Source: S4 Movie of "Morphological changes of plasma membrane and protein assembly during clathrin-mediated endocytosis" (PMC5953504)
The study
The authors combine a tip-scanning high-speed atomic force microscope (AFM), which maps the shape of the cell surface, with a confocal microscope, and use both on living COS-7 cells (monkey kidney, fibroblast-like) to follow membrane shape and protein position during endocytosis.

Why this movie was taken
It compares two endocytic proteins in the same cell. Live, untreated COS-7 cells in culture medium at 28 °C express EGFP-clathrin light chain a (green) and mCherry-caveolin1, a major component of caveolae (red). Four panels: top left EGFP-clathrin; top right mCherry-caveolin; bottom left, an overlay that appears to show only the two fluorescence channels; bottom right, the AFM image of the surface in grey. The views are aligned by probe position. Images were taken every 10 s; field 6.0 × 4.5 µm. No clock or scale bar is visible in the frames supplied, and many of the file's frames are repeats. AFM and confocal scans are not perfectly synchronised.

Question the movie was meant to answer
How do clathrin and caveolin spots relate to each other and to features of the cell surface, and how do their positions, persistence and movement compare?

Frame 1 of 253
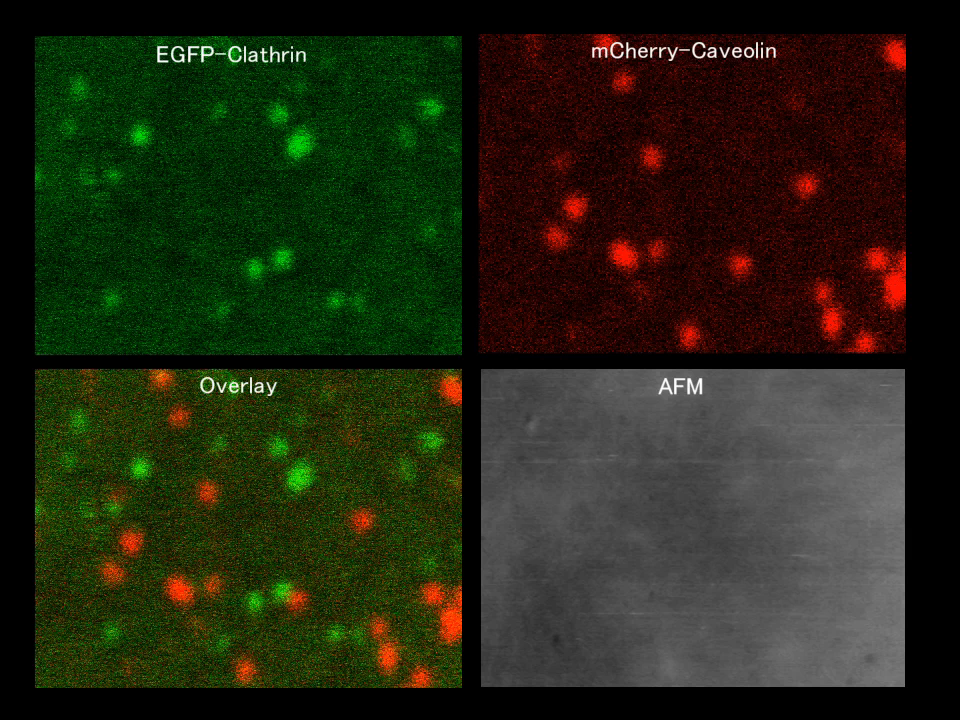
The COS-7 cell's plasma membrane carries two separate kinds of coated or scaffolded domain, and both are already populated here. Clathrin triskelia, recruited by adaptors, assemble into a lattice as the membrane bends into a pit. After dynamin cuts the neck the coat is stripped off, so from other work a productive clathrin spot typically lasts tens of seconds to a couple of minutes. Caveolin-1 instead oligomerises in cholesterol-rich membrane and, with cavins, shapes flask-like caveolae about 60–80 nm wide, many of which stay at the surface far longer. Imaging both every 10 s, with the AFM tip tracing surface height, tests whether they share sites and how their lifetimes, movement and openings differ.

At this moment EGFP-clathrin forms discrete spots of very unequal brightness, probably coats at different stages of assembly or several close together. mCherry-caveolin1 forms its own scattered spots, with the strongest at one edge of the field, perhaps clustered caveolae. The two populations are largely segregated; one clathrin spot abuts a caveolin spot, but diffraction blurs both well beyond their true size, so contact is not shown. The membrane is mostly smooth, with only a few small dark depressions that could be pits. One frame cannot reveal lifetime or motion.

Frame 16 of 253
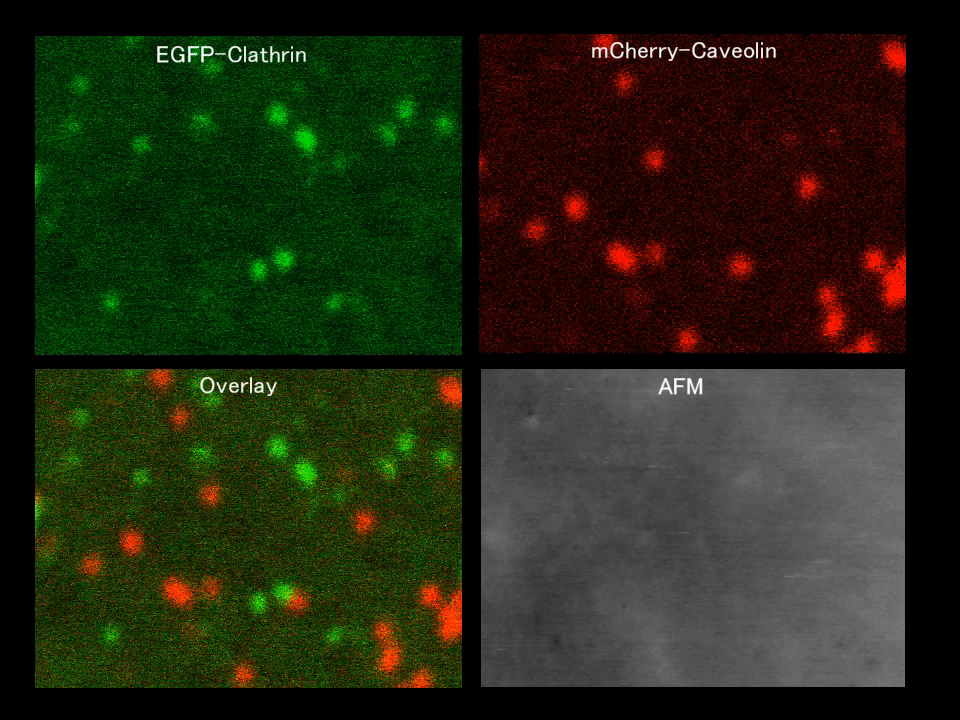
Clathrin coats turn over while most caveolin-1 domains stay in place, the first direct sign of different persistence. The brightest clathrin domain loses about a third of its area late in the interval, on one side only, while the rest stays bright. Two overlapping coats, one of them lost, would explain this, as would partial disassembly. Elsewhere one strong spot dims, several weak ones vanish and a few new ones appear, consistent with continuing assembly and uncoating; axial movement could also alter brightness, so scission is not shown.

Most caveolin spots, including the bright cluster at one edge, keep their positions, as expected of anchored caveolae. One dimmer spot wanders 0.3–0.4 µm between successive 10 s images, probably as a mobile caveola or caveolin-bearing vesicle. The adjacent clathrin–caveolin pair persists without merging.

The membrane forms a broad raised patch over the shrinking clathrin domain and is still raised once the area has fallen. It may be local swelling over a closing pit, but I see no opening there. Near the upper-left corner, a small hollow sits beside a second bump at a weaker clathrin spot.

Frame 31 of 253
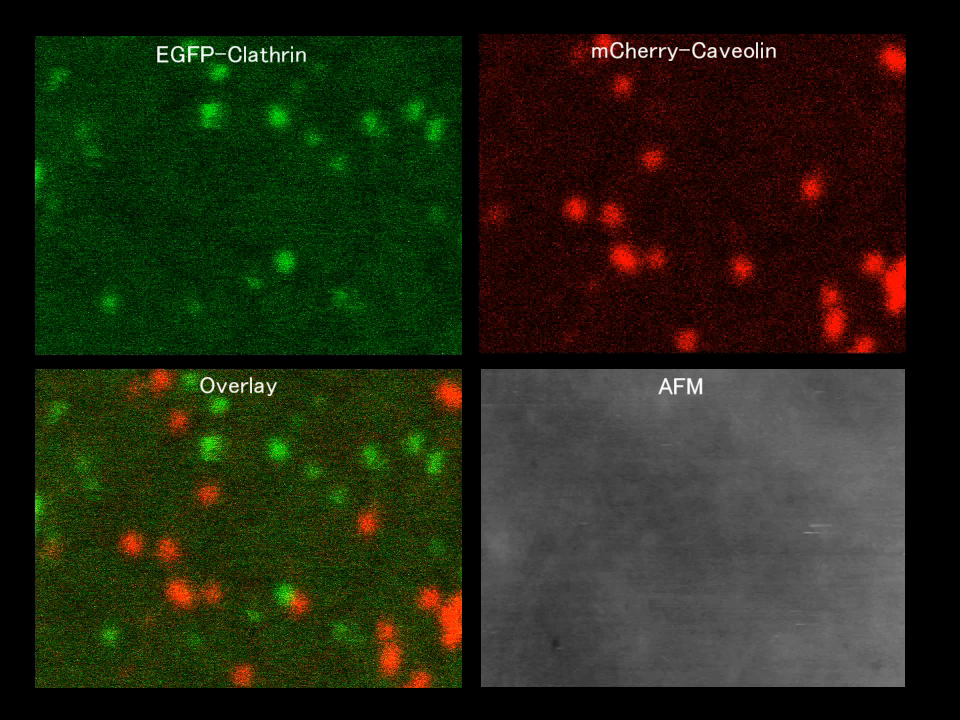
Clathrin sites now link to membrane shape, and at one of them a pit is no longer open. A small depression beside a raised bump, near one corner of the field, lay almost over a weak clathrin spot. The depression fades first, then the bump flattens and clathrin leaves that site, with a faint spot now about 0.3 µm away. This order fits a swelling that caps the pit, followed by uncoating, although scission itself is not visible. The earlier broad raised patch also flattens as its clathrin domain dims, strengthening the suggested link. Another depression stays open over a persistent clathrin spot that has no caveolin. Elsewhere a weak coat brightens strongly, and a companion of the clathrin–caveolin pair fades.

The mobile caveolin spot travels about 1 µm, overlapping an anchored one and then appearing on its far side. It probably passed by, perhaps as a caveolar carrier, though transient docking or an exchange of identities remains possible. Most other caveolin domains stay put.

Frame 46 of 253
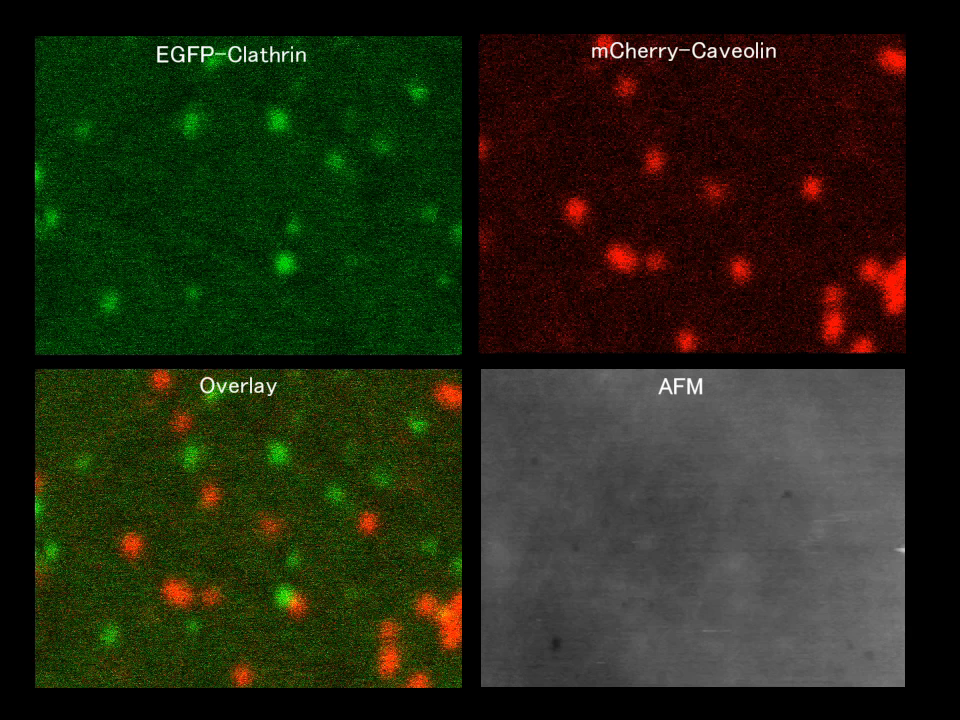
Membrane pits open over clathrin that was already there. In the upper right, a weak caveolin-free clathrin spot visible for some 20 s had at most a trace of a hollow above it; a depression now becomes distinct, nearly aligned with the spot, and deepens while the coat gains a little signal. Another small depression lies beside a second weak clathrin spot in the upper left, and the long-lived pit persists over its coat, looking wider and darker. This order fits a coat assembling before the membrane invaginates enough for the tip to detect an opening.

Other coats turn over: several nearby clathrin spots dim or disappear, and the brightest early domain is lost. A new clathrin spot rises near the persistent clathrin–caveolin pair under a small bump within about 0.1 µm of it. With no opening there, a clathrin-bearing organelle pressing up from below is as likely as a closing pit.

The mobile caveolin domain pauses, then vanishes as a dimmer spot appears about 1.5 µm away. That may be one carrier moving quickly, but departure and a separate arrival would look alike. Most caveolin stays anchored. One faint depression coincides with a stable caveolin spot, possibly a caveolar opening, though it is near the noise.

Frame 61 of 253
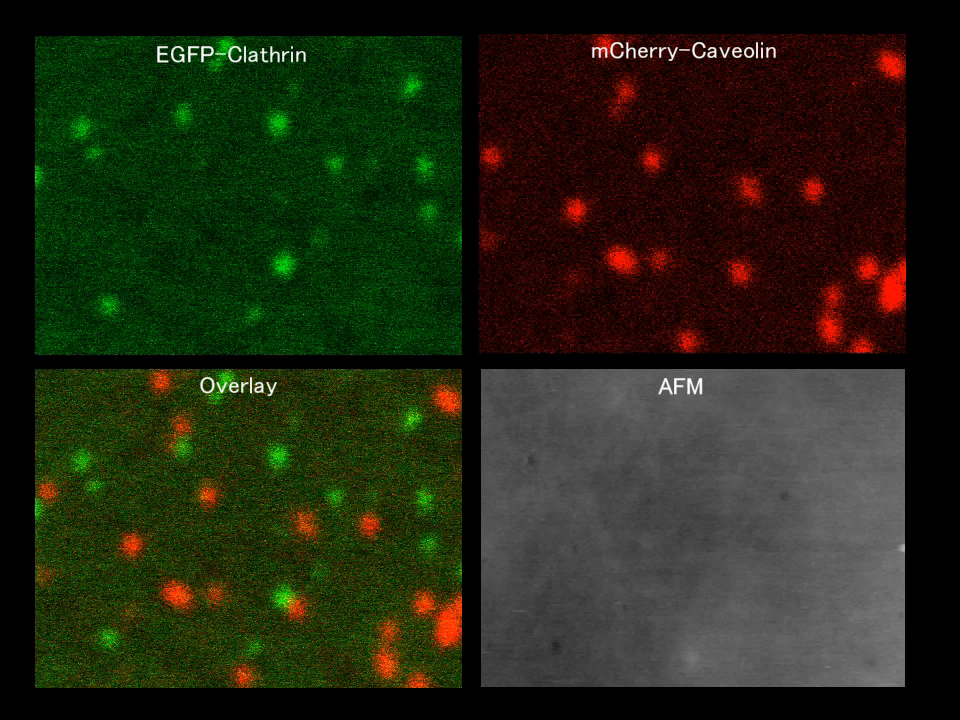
A pit can stay open while its coat is still gaining clathrin. A small caveolin-free depression, present through the interval and slightly clearer by the end, sits on a weak clathrin spot that brightens late, probably through continued recruitment, though a small move into focus would look similar. Two other depressions persist over steady clathrin spots, the largest now looking shallower, so it may be narrowing. Several coats without a clear pit disappear, including one that brightened first, and new weak ones appear.

A low bump rises late, about 0.2 µm from a newly visible weak clathrin spot, where no pit was seen. Unlike the earlier swelling, it therefore does not obviously cap a closing pit; a clathrin-bearing organelle or actin beneath the membrane could also raise it.

Caveolin stays mostly anchored, but one dim domain brightens nearly in place, then shifts about 0.5 µm, favouring intermittent transport. The clathrin–caveolin pair still does not merge.

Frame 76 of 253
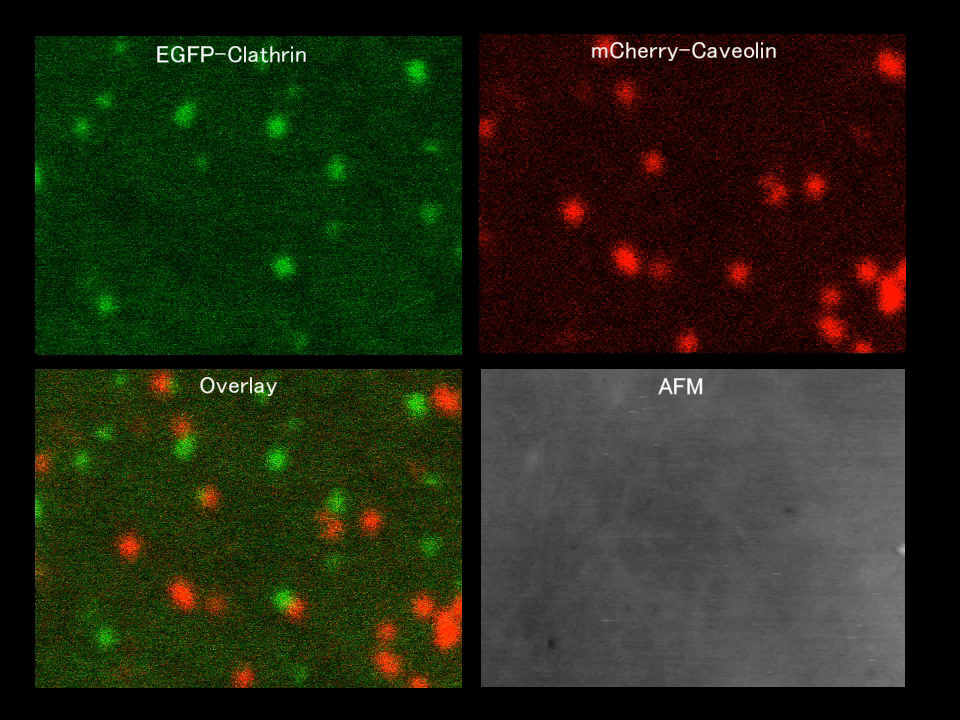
One clathrin site probably closes here. Over the weak, caveolin-free coat in the upper left, the small depression is still open in the first image but now has a raised rim on one side; 10 s later a distinct bump stands in its place. The clathrin dips and then recovers, so the coat is still present when the opening is lost. A one-sided swelling that caps the pit before uncoating fits, and in this cell type asymmetric closure depends on Arp2/3-driven actin (PMC10393992); actin and scission are not seen here. The low bump noted last time also flattens as its nearby clathrin spot disappears, making a link to that coat likelier than I suggested. Elsewhere, the pit in the upper right stays open as its coat brightens further, and the deepest pit keeps its coat.

Caveolin follows a different pattern: most domains hold position, but one near that brightening coat becomes ragged and shifts about 0.5 µm, bringing it beside the clathrin. The ragged outline suggests movement during the scan. The pit stays open, so this looks like a passing encounter rather than shared assembly. Another dim caveolin domain briefly abuts a bright neighbour, then separates without merging.

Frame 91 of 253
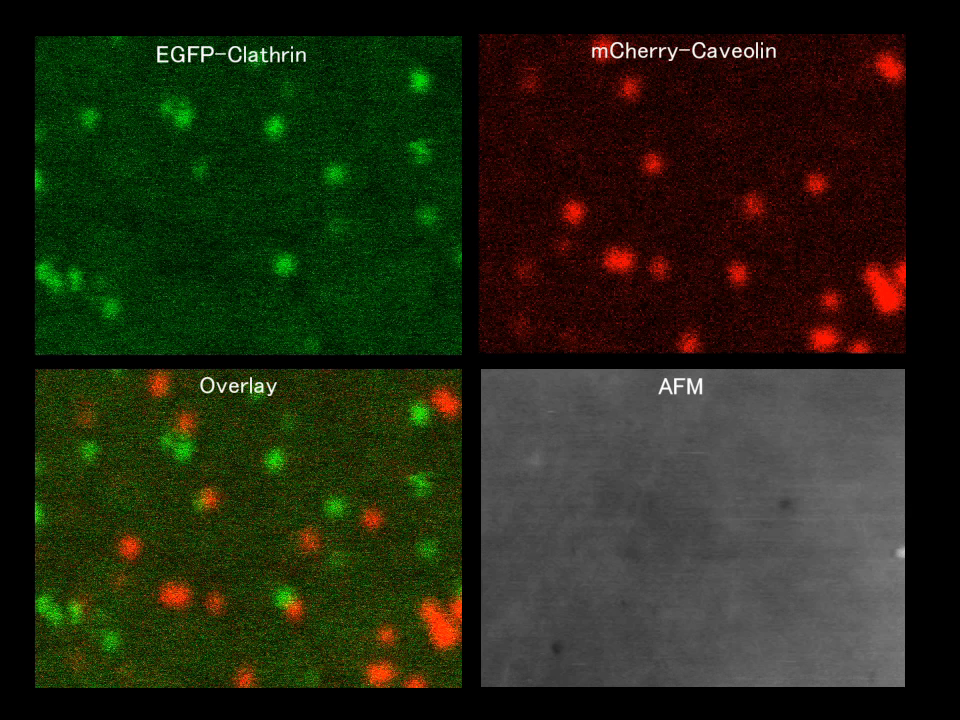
Two clathrin sites keep their pits open, so these coats have still not completed endocytosis. The upper-right pit becomes rounder and apparently wider over its steady coat, while the deepest pit and its coat shift together by about 0.1 µm, as expected of one physical structure. In the upper left, a raised patch persists over a clathrin spot; a bump therefore does not always lead quickly to uncoating.

Clathrin is also mobile at places without clear pits. A weak spot near the right edge brightens, moves about 0.4 µm, then comes partly back, and two or more spots appear at the left edge. These may be clathrin-bearing endosomes or carriers near the membrane rather than new pits, though nearby assembly is possible.

The wandering caveolin domain becomes compact and moves about 0.3 µm away from the upper-right coat, supporting a passing encounter. Most other caveolin stays in place, but bright domains change outline and one blends into the edge cluster, probably as unresolved caveolae rearrange; fusion is not shown.

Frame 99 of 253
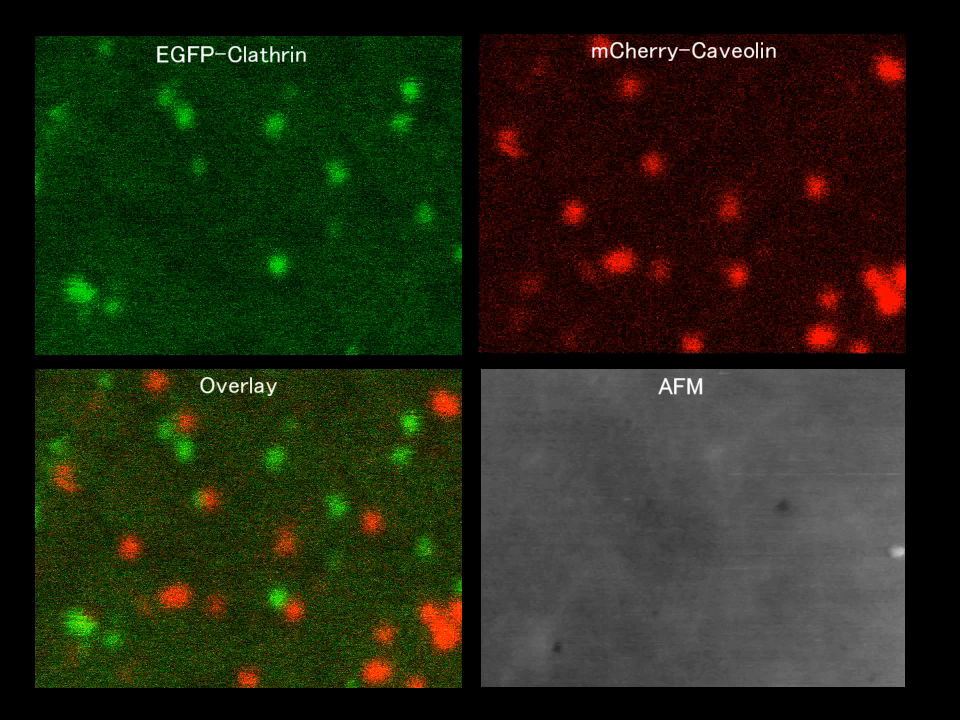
Clathrin sites and the membrane above them change quickly here. In the upper left, the raised patch falls by about a third as its clathrin spot vanishes. This fits a swelling that closes over a pit before uncoating, although a faint clathrin spot about 0.4 µm away could be the same structure having moved. A new swelling rises over the long-lived upper-centre coat, which dims by about a fifth at the same moment; with no opening ever resolved there, this may be a closing stage at a pit too narrow for the tip. The two long-lived pits stay open over coats that do not fade.

The left-edge clathrin spots give way to one bright, ragged cluster further inward. A broad bump appears close to it, so a mobile clathrin-bearing endosome pressing up from below is as likely as pit closure. Bumps alone therefore do not identify closing pits.

A bright, ragged caveolin domain appears abruptly near the left edge, more like arrival of a carrier than local assembly. The wandering domain moves another 0.3 µm from the upper-right pit, while most other caveolin stays anchored.

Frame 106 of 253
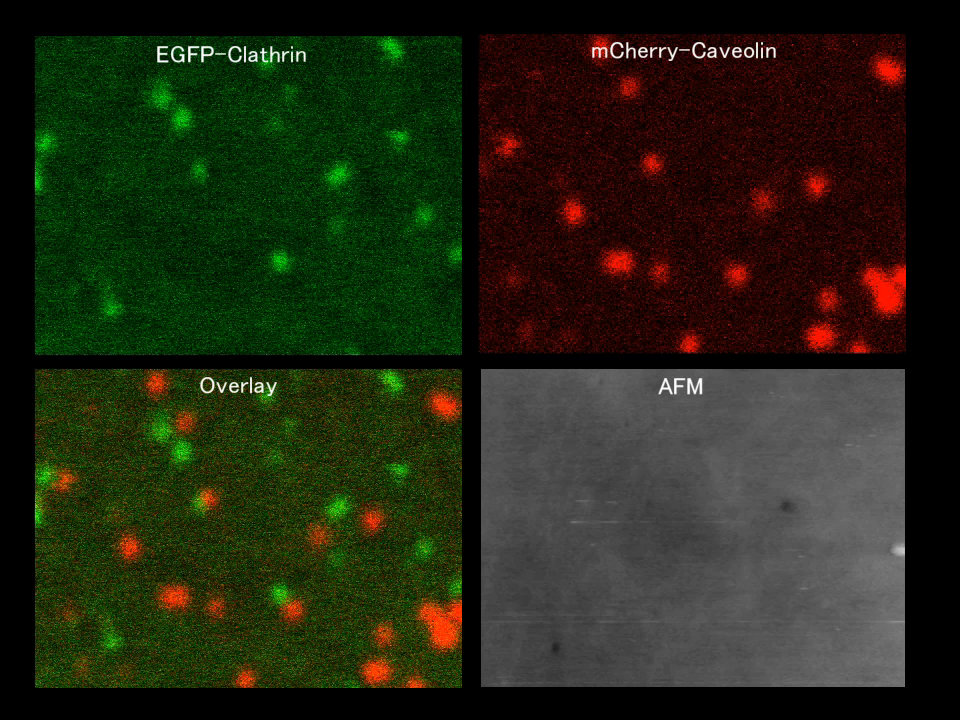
The upper-centre coat loses most of its clathrin within 10 s, while the swelling over it becomes lower and broader but has not fully gone. After at least 130 s of steady clathrin, a brief swelling followed at once by clathrin loss fits the closing stage I suggested: the membrane covers the site, then the coat is stripped off, probably after scission. No pit opening was resolved there, though, and inward movement of the coated structure would dim it too. The bright, ragged clathrin cluster in the lower left is also gone, and its broad bump has flattened with it. Its abrupt arrival and departure favour a mobile clathrin-bearing endosome, though rapid pit closure is still possible.

The deepest and upper-right pits stay open over undiminished coats.

The wandering caveolin domain reverses and moves about 0.45 µm back toward the upper-right coat, so its motion is back-and-forth rather than steady departure. A clathrin spot now lies beside the ragged left-hand caveolin domain without merging, while most other caveolin holds position.

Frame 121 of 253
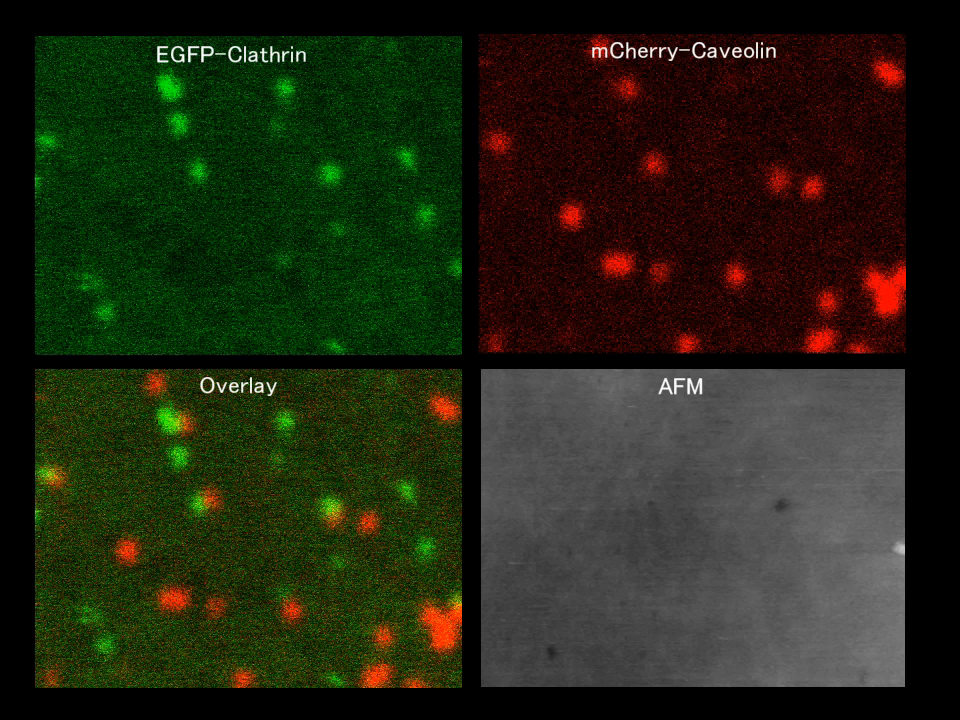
The long-lived lower-centre clathrin–caveolin pair comes apart by losing only its clathrin: the coat falls by about two thirds within 10 s after at least 140 s beside anchored caveolin, which stays bright and in place. No pit or swelling is resolved, so uncoating and inward movement are both possible, but the two proteins clearly turn over independently. Another coat near the top edge also fades.

The upper-right coat still carries an open pit of unchanged depth while the wandering caveolin domain moves about 0.35 µm onto it and stays beside it, so the signals overlap. Coat and pit shift slightly together while caveolin approaches from outside, which favours an encounter beneath or next to the pit over shared assembly, though brief docking is possible. The deepest pit also moves with its coat.

A weak spot about 0.5 µm from the emptied upper-centre site brightens, and the strongest upper-left coat gains signal, probably by recruitment. At the left edge, clathrin appears on the opposite side of caveolin and then overlaps it, suggesting independent motion.

A newer coat has grown beside an anchored upper-left caveolin domain. A tiny depression there lies nearer the caveolin, and faint traces were present before that clathrin arrived, so it may be a caveolar opening.

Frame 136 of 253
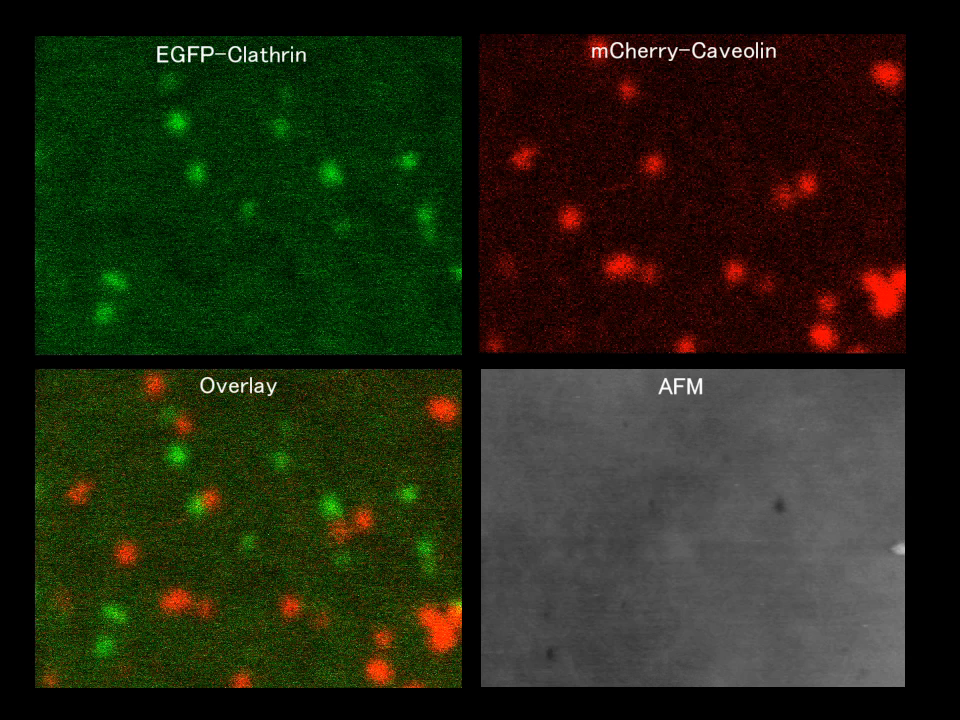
Clathrin returns to the upper-centre site that lost its coat some 30–40 s earlier: a weak caveolin-free spot reappears at the same place, strengthens, and by the end has the first trace of a hollow over it. A fresh coat reusing a favoured membrane patch would explain this; an old structure rising back toward the surface could look alike.

Two other clathrin signals drop. The spot about 0.5 µm from that site almost disappears early, and the strongest upper-left coat dims, then falls sharply. With no pit or swelling at either, uncoating and inward movement are equally possible. The upper-left coat's caveolin neighbour stays put, so only the clathrin changed.

The wandering caveolin domain moves about 0.25 µm off the upper-right coat, toward an anchored caveolin domain, while coat and open pit remain aligned. This supports a brief encounter over shared assembly. The left-hand caveolin domain also loses its overlapping clathrin, then shifts about 0.4 µm without it, again showing independent movement.

The deepest pit keeps its coat, beside a second clathrin spot that moves and brightens. The tiny depression at the upper-left clathrin–caveolin pair is weak at first and distinct again at the end.

